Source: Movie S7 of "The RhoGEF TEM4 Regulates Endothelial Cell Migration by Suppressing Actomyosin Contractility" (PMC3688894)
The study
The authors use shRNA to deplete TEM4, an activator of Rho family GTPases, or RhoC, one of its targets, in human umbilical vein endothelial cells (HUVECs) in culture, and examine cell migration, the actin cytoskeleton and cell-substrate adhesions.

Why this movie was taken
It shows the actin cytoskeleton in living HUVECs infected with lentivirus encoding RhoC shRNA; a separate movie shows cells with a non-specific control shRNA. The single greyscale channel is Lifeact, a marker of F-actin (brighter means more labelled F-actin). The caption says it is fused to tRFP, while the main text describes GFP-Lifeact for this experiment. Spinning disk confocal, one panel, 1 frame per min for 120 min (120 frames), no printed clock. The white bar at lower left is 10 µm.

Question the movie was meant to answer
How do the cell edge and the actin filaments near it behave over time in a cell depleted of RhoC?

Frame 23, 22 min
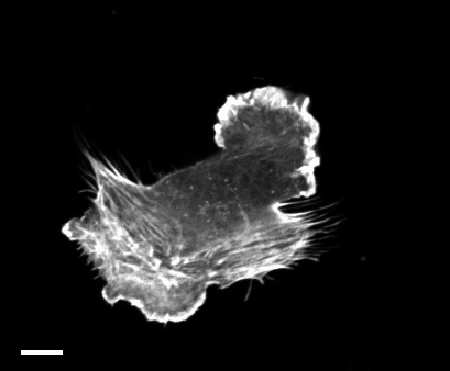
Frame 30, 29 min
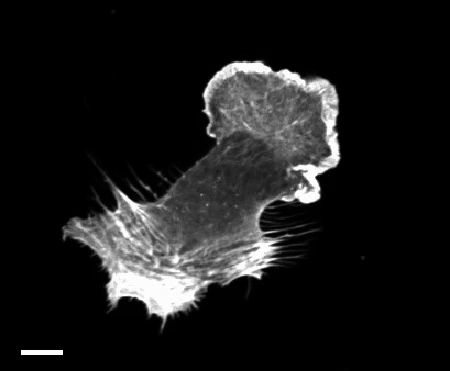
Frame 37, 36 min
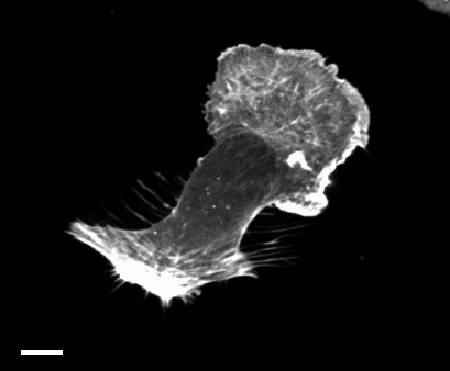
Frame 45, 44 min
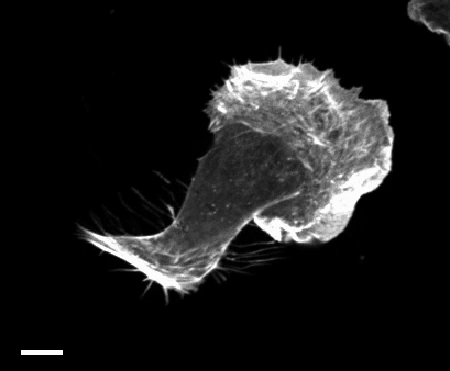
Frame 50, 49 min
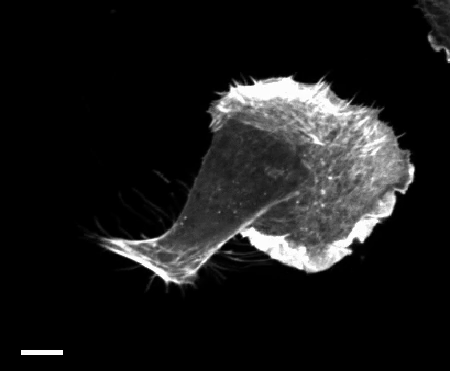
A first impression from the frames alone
The protrusive zone travels around the cell in one rotational sense, twice, instead of simply flipping between two poles. Seen: the first front starts as a fan on the upper side (17-29 min). Its rim then moves to the right flank (36-44), the lower right (49), the bottom (59-65) and the tail-side lower left (70-80), where it dies. The second front starts at the upper margin (64-69), shifts to the upper right (82-86) and right shoulder (93-99), then fails. Protrusion restarts at the lower right corner (103) and runs to the bottom (113-120). In both passes the rim is usually lost from its trailing end, for example the outer corner at 71-75, the inner crest at 89-98 and the upper flank at 114-116. My summary described alternation of two regions, which could be a projection of a rotating wave. Established: lateral protrusion waves are known in other cells. Inference: a refractory, contractile state behind each moving front (dense bundles form where the rim is lost) could set the direction, and weak RhoC-dependent confinement could let the wave run. Exceptions: the first fan initially spread both ways, the early lower-left lamellipodium (6-23 min) moved the other way, and the step at 99-103 skips a spiky stretch. Two passes in one cell could be chance.

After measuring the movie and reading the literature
A cell's leading edge slides around its rim
In one blood-vessel cell lacking RhoC, the pushing edge slid sideways around roughly two fifths of the cell's rim in about 38 minutes, but it did this only once, and later edges mostly appeared at new places.

What is missing comes first. There is one Lifeact movie of a RhoC-depleted cell, no matched vigorous control, no rescue and no GTPase readout. Dependence on RhoC and cause are untested.

The claim was that the protrusive edge travels around the rim in one sense, twice. I mapped edge velocity in all 120 frames, by angle and by a coordinate following the outline, free of centroid movement. One of the two passes is clear travel.

From frame 18 to 33 the upper fan mainly grows in place. From 34 to 72 its trailing end stalls while new edge is recruited clockwise, and the zone moves through about 144 degrees of perimeter at roughly 2.4 um/min, both ends at similar rates. A search over 50 time windows finds this stretch, with corrected p=0.007; simulated flipping poles give no signal.

The second pass is not a repeat. A new front opens at the top while the first is still active, widens, and is nearly still after frame 73. It fails as another cell closes in, and protrusion restarts at a separate lower-right site with no net drift. An early lower-left front drifts the opposite way, and the uncorrected whole-movie test gives only p=0.06. Contact-induced repolarisation is a plausible inference for the jump.

The proposed contractile wake gets little support. Lifeact behind the edge is low when protrusion stops and rises 8-20 minutes later; the second front emerges from bundle-rich margin, the third from mixed margin. A recovery time of about 30 minutes is possible, from one event.

Recurrence is not established. One of four RhoC-depleted cells in phase Movie S3 turned counter-clockwise in 12 of 14 steps, but shuffling the order gives p=0.055, and the other three show nothing consistent. Two control movies and a TEM4-depleted movie show no drift, nor does one TEM4-depleted phase cell, with weak power. The opposite sense in the S3 cell gives no support for a handedness.

The paper shows this cell in Fig 4A and describes collapse, re-protrusion and turning; its kymographs use fixed lines. Fig 7 shows enlarged adhesions after RhoC loss. The nearest known result is travelling protrusion waves in highly adhesive keratocytes, much faster; a shared adhesion mechanism is speculation. What is new is one slow pass in one endothelial cell: a new case of a known kind. Edge-velocity maps of many isolated control and RhoC-depleted cells would decide it.

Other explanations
1) Two fixed poles flipping (the paper's collapse and re-protrusion): rejected for frames 34-72; fair for frames 64-120, where the top re-protrudes after collapse. About 15% as a full account.
2) Centroid movement or whole-cell rotation: the centroid-free map shows the same drift. The arc coordinate follows outline, not membrane material, so some slip is possible. About 5%.
3) Contractile, bundled wake sets the direction: little support. Inner-band Lifeact at sites losing protrusion is 181 at -12 min, 146 at loss, 135 at +4 and 205-211 at +16 to +20, so bundles follow loss. The second front starts at bundle-rich sites (69th-99th percentile). The third is mixed (26th-93rd percentile), which neither supports nor excludes it. A recovery time of about 30 min at the top (off about frame 35, on 64) is possible, from one event. About 20% that contractility is causal; not tested.
4) Contact inhibition: plausible for the failure and jump at 99-105 (about 55%), but the rim fades at a 10-12 px gap, just before visible body contact. It cannot explain frames 34-72.
5) Chance persistence in a randomly turning cell: the test shows drift in this cell, not that the cell type does it; cannot be excluded with one pass.

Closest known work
PMC3086868 (nearest; opened by passages): keratocytes on highly adhesive surfaces show travelling waves of protrusion on edge-velocity maps, period 100-400 s, with large adhesions at stalled edges. Same: protrusion moving along the edge. Differs, and all that is left as new: a single slow pass (about 38 min, two fifths of the perimeter) in one RhoC-depleted endothelial cell.
PMC6705860 (opened): microglial ruffles of about 6 s bias turns; its introduction says ruffles travel around the cell periphery. Far faster and smaller.
PMC7380942 (opened): RhoA-Rac1 waves propagating along a cell between front and rear; not around the rim.
PMC3305346 (abstract only): Dictyostelium curvature waves, front to back, about 35 um/min.
PMC3818223 (abstract only): RhoC biosensor; no lateral travel in the abstract.

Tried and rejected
My first draft gave the pass as frames 18-72 and 183 deg; end-tracking shows frames 18-33 are mostly growth in place, so it is narrowed. My draft counted S3 as a repeat; the order-shuffle test (p=0.055) downgrades it to a possible case. The time window had been chosen after viewing, so a window-search correction was run (p=0.007). The first S5/S4 segmentation failed, was redone and is still unstable. Lag peaks in S6, S5 and S4 wander in sign or have low correlation at 5-10 min (for example S5 +7 then -10, S4 +12 then -87), so they give no drift but also little power. S3 has 16 frames although its caption implies more, so its interval is uncertain, and steps averaging 57 deg could hide jumps. Touching cells were split by watershed. One script failed on syntax. Literature search: seven usable, one returned only physics, so absence is weak.

